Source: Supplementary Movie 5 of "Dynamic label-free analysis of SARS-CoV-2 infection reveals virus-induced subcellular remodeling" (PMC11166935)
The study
The authors film living human U2OS-ACE2 cells with holotomographic microscopy, which maps refractive index without stains, and use machine learning to outline cells and organelles. They compare uninfected cells, cells infected with SARS-CoV-2 (Wuhan or Omicron BA.1), and cells expressing the fusogenic protein Syncytin-1.

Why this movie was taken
It is one of seven uninfected control movies (the "M" label probably means mock). Both panels show the same field. Right: refractive index signal in grey. Left: the same signal overlaid with computed masks: nuclei cyan, nucleoli magenta, mitochondria red, lipid droplets green; the thin pale lines appear to be the cell outlines. Colours are software predictions, not fluorescence. Images are maximal projections along z (-2 to +6 µm around focus). One frame every 12 min; printed clock 00h00min to 35h00min. Scale bar 20 µm.

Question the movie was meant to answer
Without virus or Syncytin-1, how do the cells and their nuclei, nucleoli, mitochondria and lipid droplets look and behave over this period, and do the masks follow them?

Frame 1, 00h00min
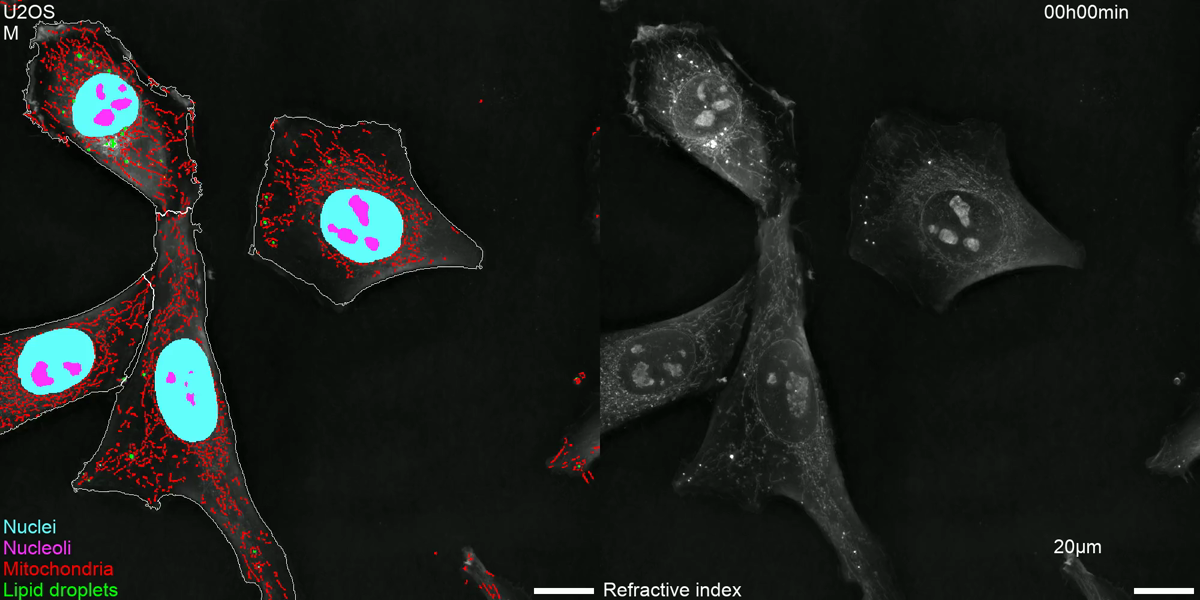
These are human osteosarcoma cells (U2OS) carrying ACE2, the SARS-CoV-2 entry receptor, but probably mock-treated. Without spike or Syncytin-1, neighbours have no added fusogen to merge their membranes, so this culture sets the baseline for growth, migration, division and organelle turnover against which infection and syncytium formation can be judged. Refractive index largely reports dry mass: protein- and RNA-rich nucleoli, where ribosomes are assembled, stand out from the more dilute nucleoplasm, and lipid droplets appear as compact, very refractile stores.

At the start the cells are in interphase, spread and adherent, each fully visible one with a single smooth oval nucleus containing several irregular nucleoli. Their mitochondria form threads and short rods, dense around the nucleus of the isolated polygonal cell and running along the axis of its elongated neighbour, as expected if microtubules organise them. Three cells touch but keep separate outlines, so contact here is not fusion. Lipid droplets are few, except in the uppermost cell, whose denser, granule-rich cytoplasm and ruffled edge suggest a thicker or more active cell; some granules may be lysosomes, and only some are masked as lipid. In the elongated cell, the mask captures only part of the nucleolar material visible in the refractive index.

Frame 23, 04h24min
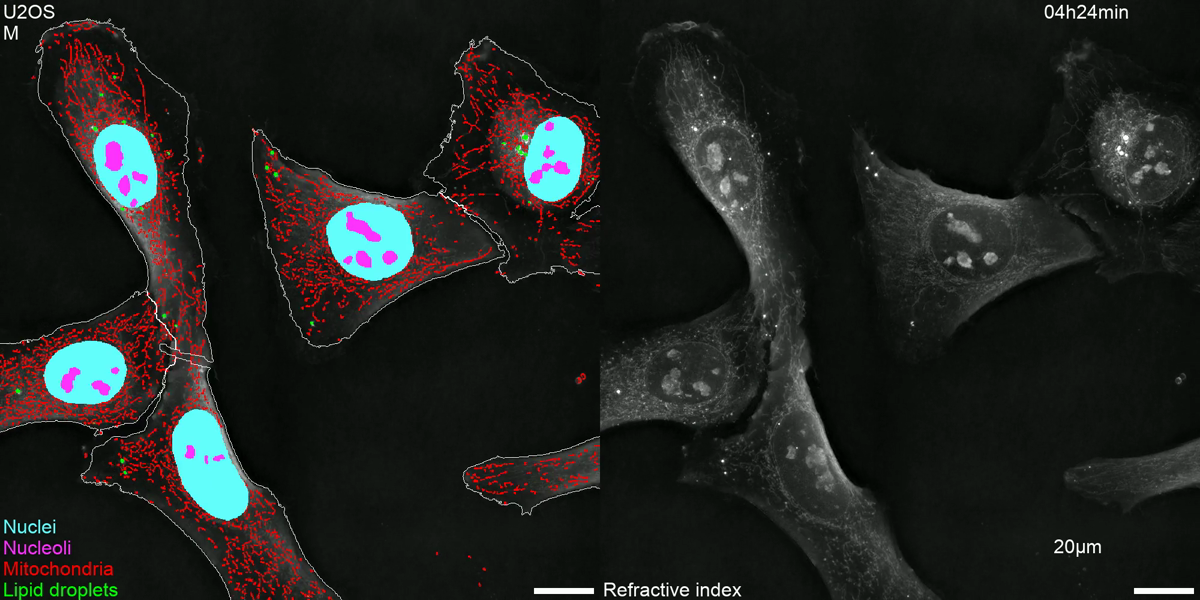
The cells are migrating and testing contacts without fusing. Over 4.4 h the uppermost cell flattens and stretches toward its elongated neighbour, and both nuclei move roughly 20-25 µm in that direction while the isolated cell's nucleus barely shifts, so this is cell movement rather than drift. Around 3 h their junction thins to strands, then the cells broaden back into contact. This is probably adhesion and actomyosin tension being remodelled; a fused cytoplasm would not be expected to pull apart this way. The uppermost cell's mitochondria now run along its long axis and its granule cluster has dispersed, which fits its spreading.

The isolated cell changes from polygonal to triangular and meets a newcomer carrying bright granules beside its nucleus; they keep separate outlines. No cell divides, and each fully visible cell keeps one nucleus.

The masks falter at places: the touching pair is briefly outlined as one cell, a false "nucleus" appears near their junction at 03h36, and the elongated cell's nucleolar mask fluctuates although its nucleoli persist in the refractive index.

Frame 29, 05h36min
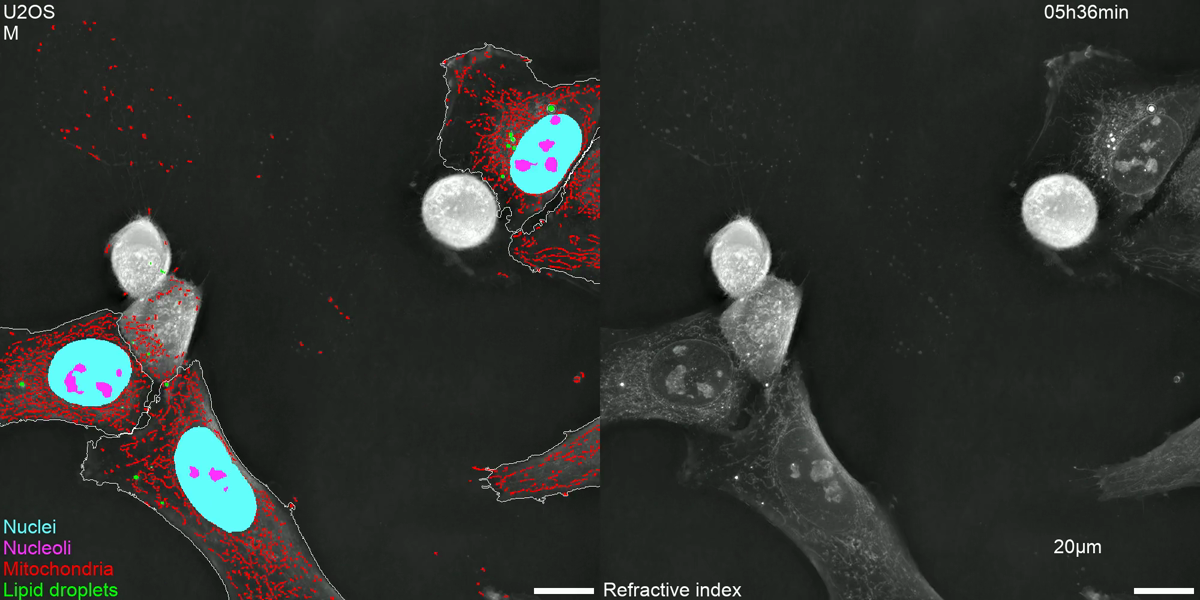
Two neighbouring cells leave interphase: the uppermost one divides, and the formerly isolated triangular cell rounds up, probably also for mitosis. The uppermost cell draws in its edge from 04h48 and is a bright, teardrop-shaped body by 05h12. Two bodies replace it by 05h24, and the lower one is already flattening at 05h36. That rapid respreading, without blebbing, argues against death, although the 12-min sampling misses the chromosome movements and furrow. The triangular cell retracts its margins while its nucleoli persist to 05h12, then becomes a sphere by 05h24.

In other dividing cells, Cdk1 loosens focal adhesions while cortical actomyosin and osmotic pressure drive rounding. Here the rounding cells leave thin retraction fibres and faint footprints, probably membrane and adhesion remnants. Their strong signal fits the same dry mass packed into a thicker, more compact body.

The masks lose most rounded-cell features, briefly assign a doubtful nucleus with nucleoli to one daughter at 05h24, and mislabel footprints as mitochondria.

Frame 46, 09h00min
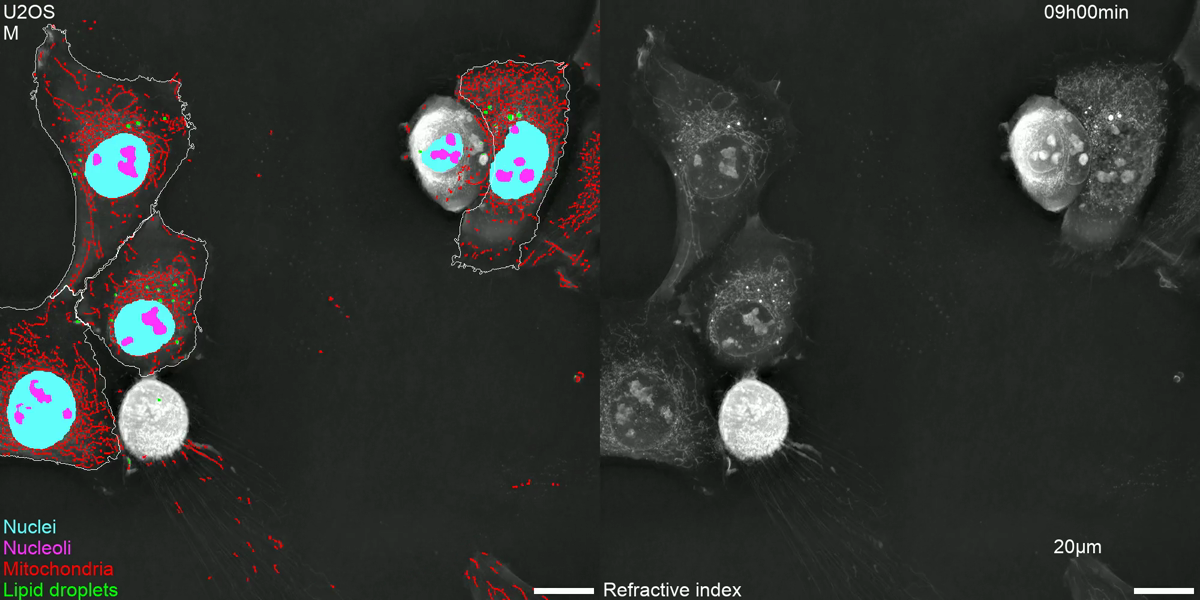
The uppermost cell's division is complete: its two daughters have returned to interphase, and the elongated cell is now entering mitosis. By 06h12 both daughters are spread and contain visible nucleoli, as expected when mitotic Cdk1 activity falls and rRNA synthesis resumes. Their nuclei, smaller than the elongated cell's, enlarge modestly. One daughter extends a protrusion from 06h48 and its nucleus follows, carrying it into its mother's old footprint, perhaps guided by leftover matrix. All the touching cells keep separate boundaries.

The elongated cell is still flat with clear nucleoli at 08h48 but is a sphere by 09h00, tethered by retraction fibres along its former axis, so it rounds within one 12-min interval.

The other rounded cell, a sphere at 05h48, is an oval body beside a hazy second one by 06h00, and from about 07h24 shows two nucleolar clusters, each inside its own nuclear outline. This suggests mitotic exit, with daughters stacked in depth or incomplete cytokinesis; projection cannot separate these, and the body remains thick.

The masks add transient nuclear fragments to the daughters, at 06h12 and 07h48, and call retraction fibres mitochondria.

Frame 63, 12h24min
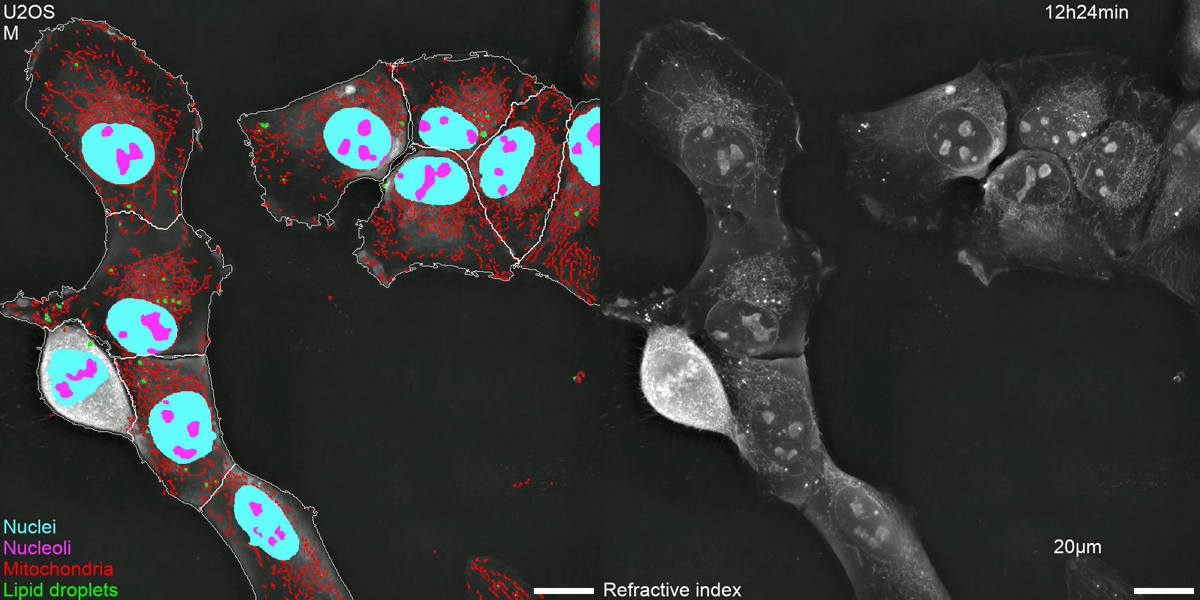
Two more divisions finish and a third cell enters mitosis. The elongated cell's sphere is already two joined bodies at 09h24, and by 09h36 they respread along the line of the old retraction fibres. In other cells such fibres stay attached and guide daughter spreading. Both daughters contain nucleoli by 10h00, and their nuclei then enlarge.

The granule-bearing newcomer divides almost in step. It is flat with nucleoli at 09h00 and a sphere at 09h12; at 09h24 it is a furrowing pair with a dense chromatin band in each half, about 19 µm apart, so anaphase is caught directly within 24 min of interphase.

The cluster then spreads into four separately outlined cells, each with one nucleus. The thick cell therefore most likely produced two stacked or closely apposed daughters rather than one binucleate cell. By 12h24 one of these daughters pushes out a broad lamella as a gap opens behind it, the opposite of fusion.

The large flat cell beside the chain is still spread at 12h00, contracting at 12h12, and a dense teardrop by 12h24. An irregular dense band crosses it, which the masks call nucleoli but is probably condensed chromosomes. The masks missed the lower daughter's nucleus at 10h12.

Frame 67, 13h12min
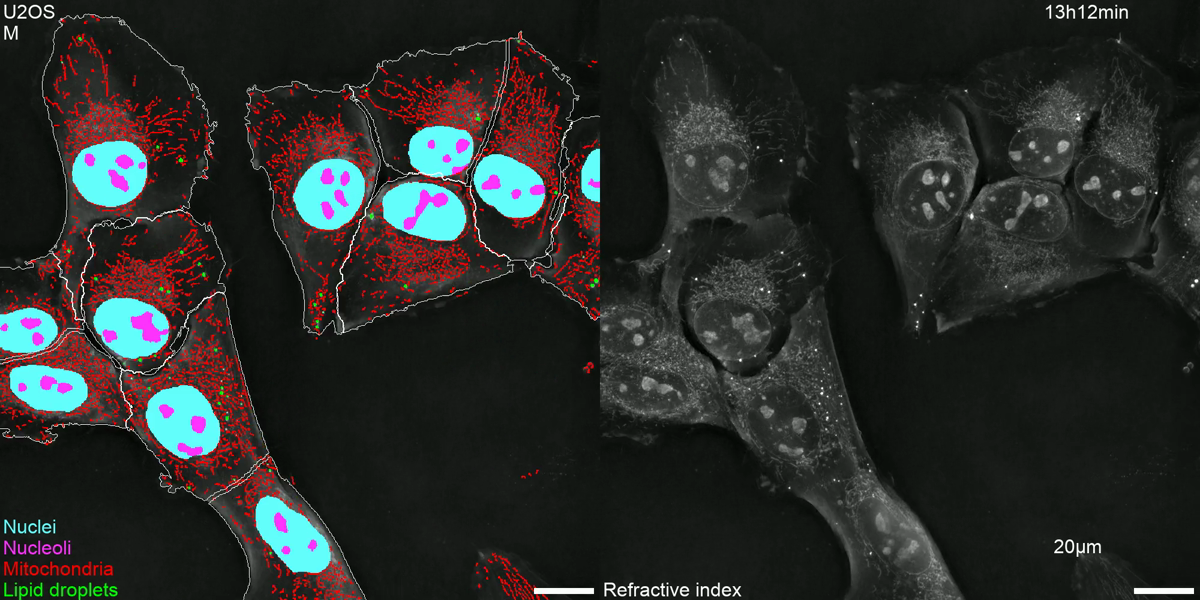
The teardrop cell completes a two-way division, and the movie catches chromosome segregation again. At 12h36 two parallel dense bands, compact chromatin in anaphase, lie about 18 µm apart with a furrow cutting in between them. This supports reading the masked "nucleoli" at 12h24 as chromosomes. In other animal cells, the spindle separates the chromatids and positions the actomyosin ring that makes this furrow. By 12h48 a cleft divides two flattening bodies, and by 13h00 they are spread, separately outlined daughters, each with one nucleus and visible nucleoli.

Between those last two frames, nuclei jump by a median of about 6 µm, against 1-2 µm in other intervals, and nearly every cell changes shape at once. Another uninfected field of the same series breaks at the same clock step, so recording almost certainly paused; the speed of respreading and nucleolar reassembly is therefore unknown.

The middle chain cell afterwards has curved gaps along its borders, probably from junctional retraction or remodelling as neighbours pull, with no sign of fusion. The masks lose the anaphase cell altogether and add a false nuclear fragment to an interphase neighbour at 13h00.

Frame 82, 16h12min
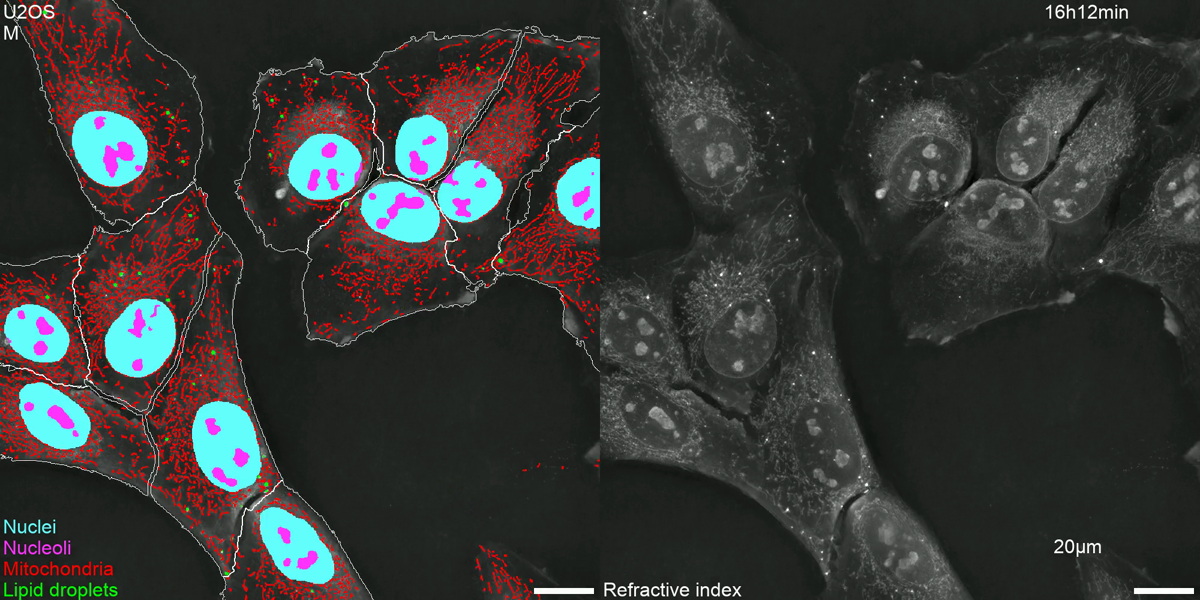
No cell divides over these three hours; the cells polarise away from one another while staying in contact. In the four-cell cluster, the nuclei crowd toward the shared junctions and the rightmost one moves about 13 µm inward, while mitochondria fan toward the free edges. Similar layouts in other cells reflect contact inhibition of locomotion, in which cell contacts suppress protrusion and microtubules and motors reorient organelles; that is probably happening here. Between 14h12 and 15h12 the leftmost cluster cell withdraws its long tail, leaving a dense knob near its nucleus, and by 16h12 it has spread a lamella on its free side.

In the chain, the middle cell broadens as its deep curved gap shrinks, supporting junctional remodelling. Its top neighbour pulls back to a narrow contact, and new slits open lower down. Adjacent nuclei at the cluster's centre could suggest a syncytium, but clefts and outlines still divide them. The masks mislabel the middle cell's nuclear rim as nucleolus from 14h12 to 15h12.

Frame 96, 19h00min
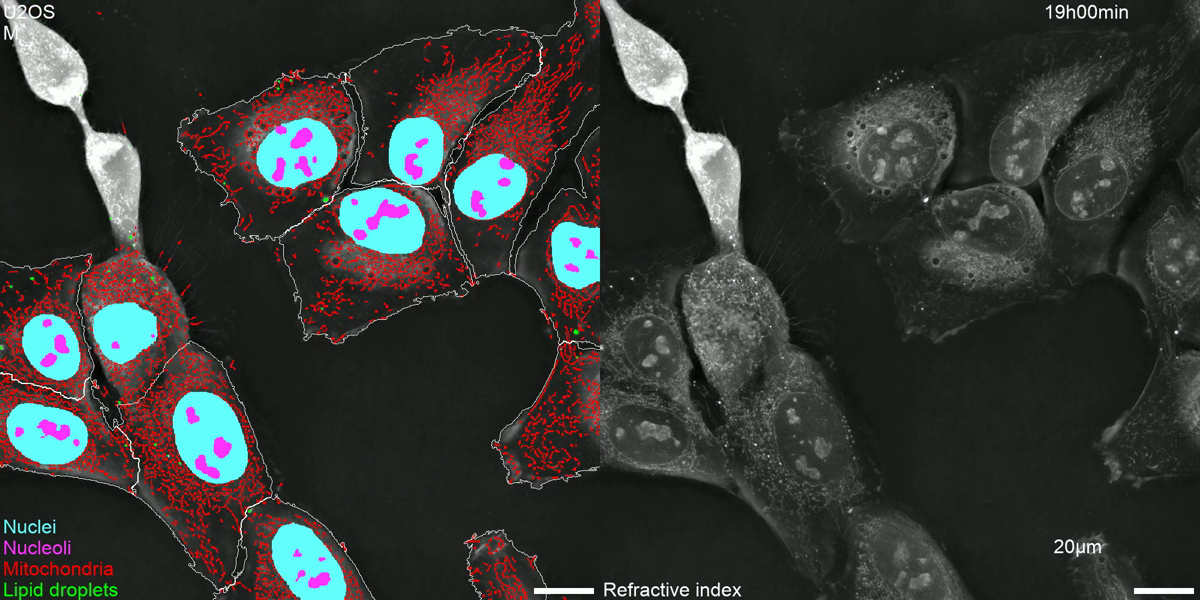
Division resumes, with two chain neighbours at successive stages. The top cell, flat at 18h00, narrows to a dense spindle shape by 18h36 and at 18h48 carries a metaphase plate across its long axis without rounding into a sphere. By 19h00 two compact bodies, each with a dense chromatin patch, are joined by a thin bridge, so anaphase falls between frames and cytokinesis is well advanced. The middle cell keeps its nucleoli to 18h48, then by 19h00 is a dense granular body with no clear nucleolus, trailing retraction fibres: probably mitotic entry, when Cdk1 stops rRNA synthesis. The lower daughter's tail meets it, but contact alone does not show fusion.

A cell at the field edge almost certainly divided first. Its nucleoli, clear at 16h48, are gone by 17h12; by 17h24 two dense bodies flank a new gap, and at 17h36 the visible one has a small nucleus without masked nucleoli, which reappear by 17h48-18h00.

In the cluster, the leftmost cell accumulates low-index perinuclear vesicles, probably fluid-filled macropinosomes or endosomes, and protrudes toward the vacated space. The masks call the plate nucleolus at 18h48, omit both chain daughters at 19h00 and still assign the rounding middle cell a nucleus.

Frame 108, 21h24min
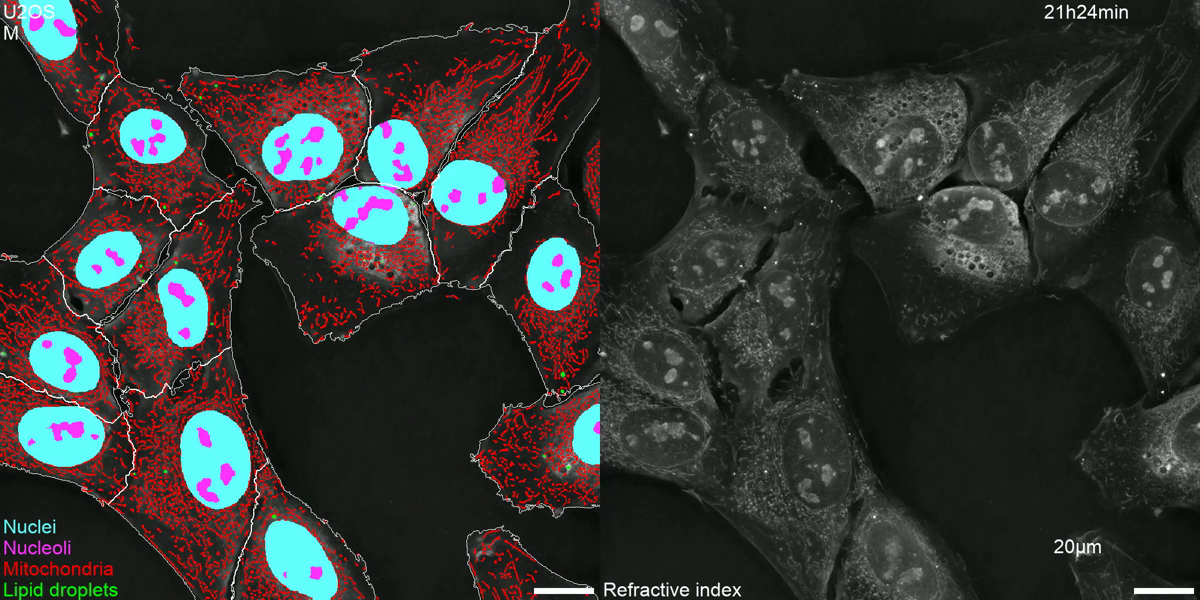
The middle chain cell completes mitosis, confirming its suspected entry at 19h00, and both chain pairs return to interphase. At 19h12 it carries a metaphase plate; by 19h24 it is two compact bodies, each with a dense chromatin band, probably telophase, so segregation takes one 12-min interval. By 19h36 they are flattening, by 19h48 their nuclei are small and irregularly masked, and by 20h12 these are smoother, larger ovals containing nucleoli. This fits nuclear import and renewed rRNA synthesis after mitosis. The masked mitochondria lengthen from crowded dots into threads, perhaps as organelles fuse again, although flattening also makes threads easier to resolve.

The four daughters spread into vacated space. The strand between the two families shortens into broad contact, and protrusions reach the cluster. Separate outlines and persistent slits, including one between the new siblings, favour adhesion over fusion.

Low-index vesicles now crowd around the nucleus of the cluster's lowest cell too, so such vacuolation can occur without virus. At 19h12-19h24, the masks call the condensed chromatin nucleoli.

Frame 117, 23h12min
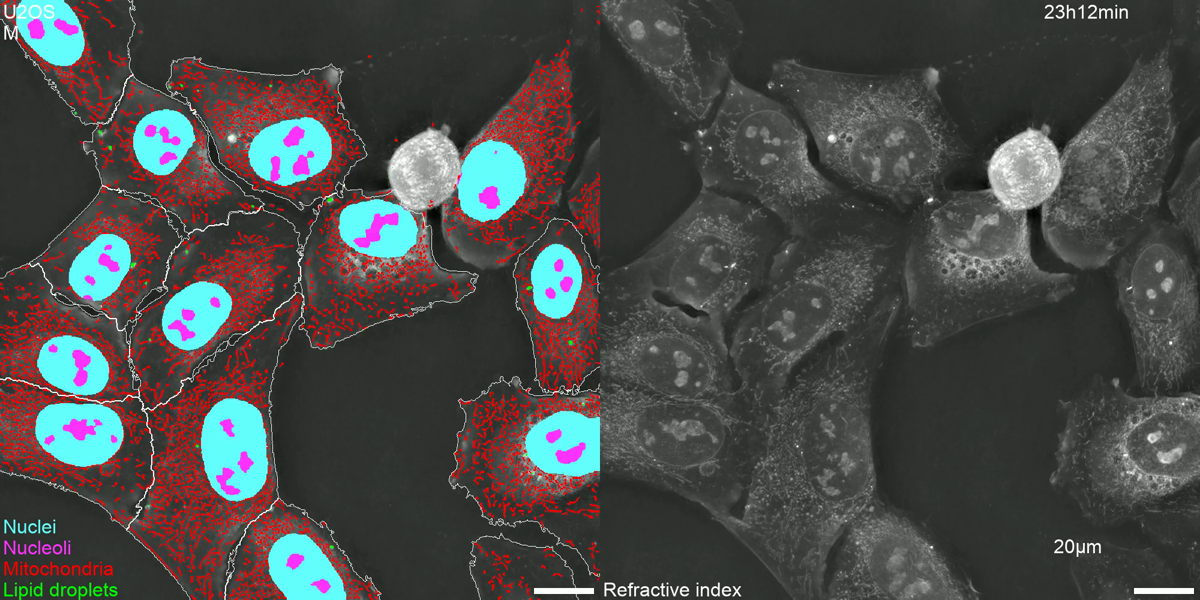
The cluster's upper-middle cell enters mitosis: still flat and nucleated at 22h48, it is a dense teardrop on a retraction fibre at 23h00 and a sphere by 23h12, with faint beaded remnants marking its former upper edge. Its masked nucleoli dwindle to one beforehand, consistent with nucleolar disassembly in prophase. Its retreat frees the neighbours' edges. The right-hand cluster cell also draws in its lower margin, and its nucleoli look fainter in the refractive index, so it may be next, though losing an attached neighbour could explain the retraction.

In the chain, the middle cell's daughter nearest the cluster broadens its contact with the cluster's lowest cell from 21h36. Its nucleus turns and its mitochondria spread ahead toward the contact, while the slits beside it shrink. Outlines persist, favouring adhesion over fusion.

The leftmost cluster cell loses most of its low-index vesicles, which fits macropinosomes shrinking or maturing. A dense perinuclear body, possibly lysosomal, persists unmasked as lipid; the lowest cell stays vacuolated. The masks omit the sphere's contents and briefly add a false nucleus to an upper chain cell.

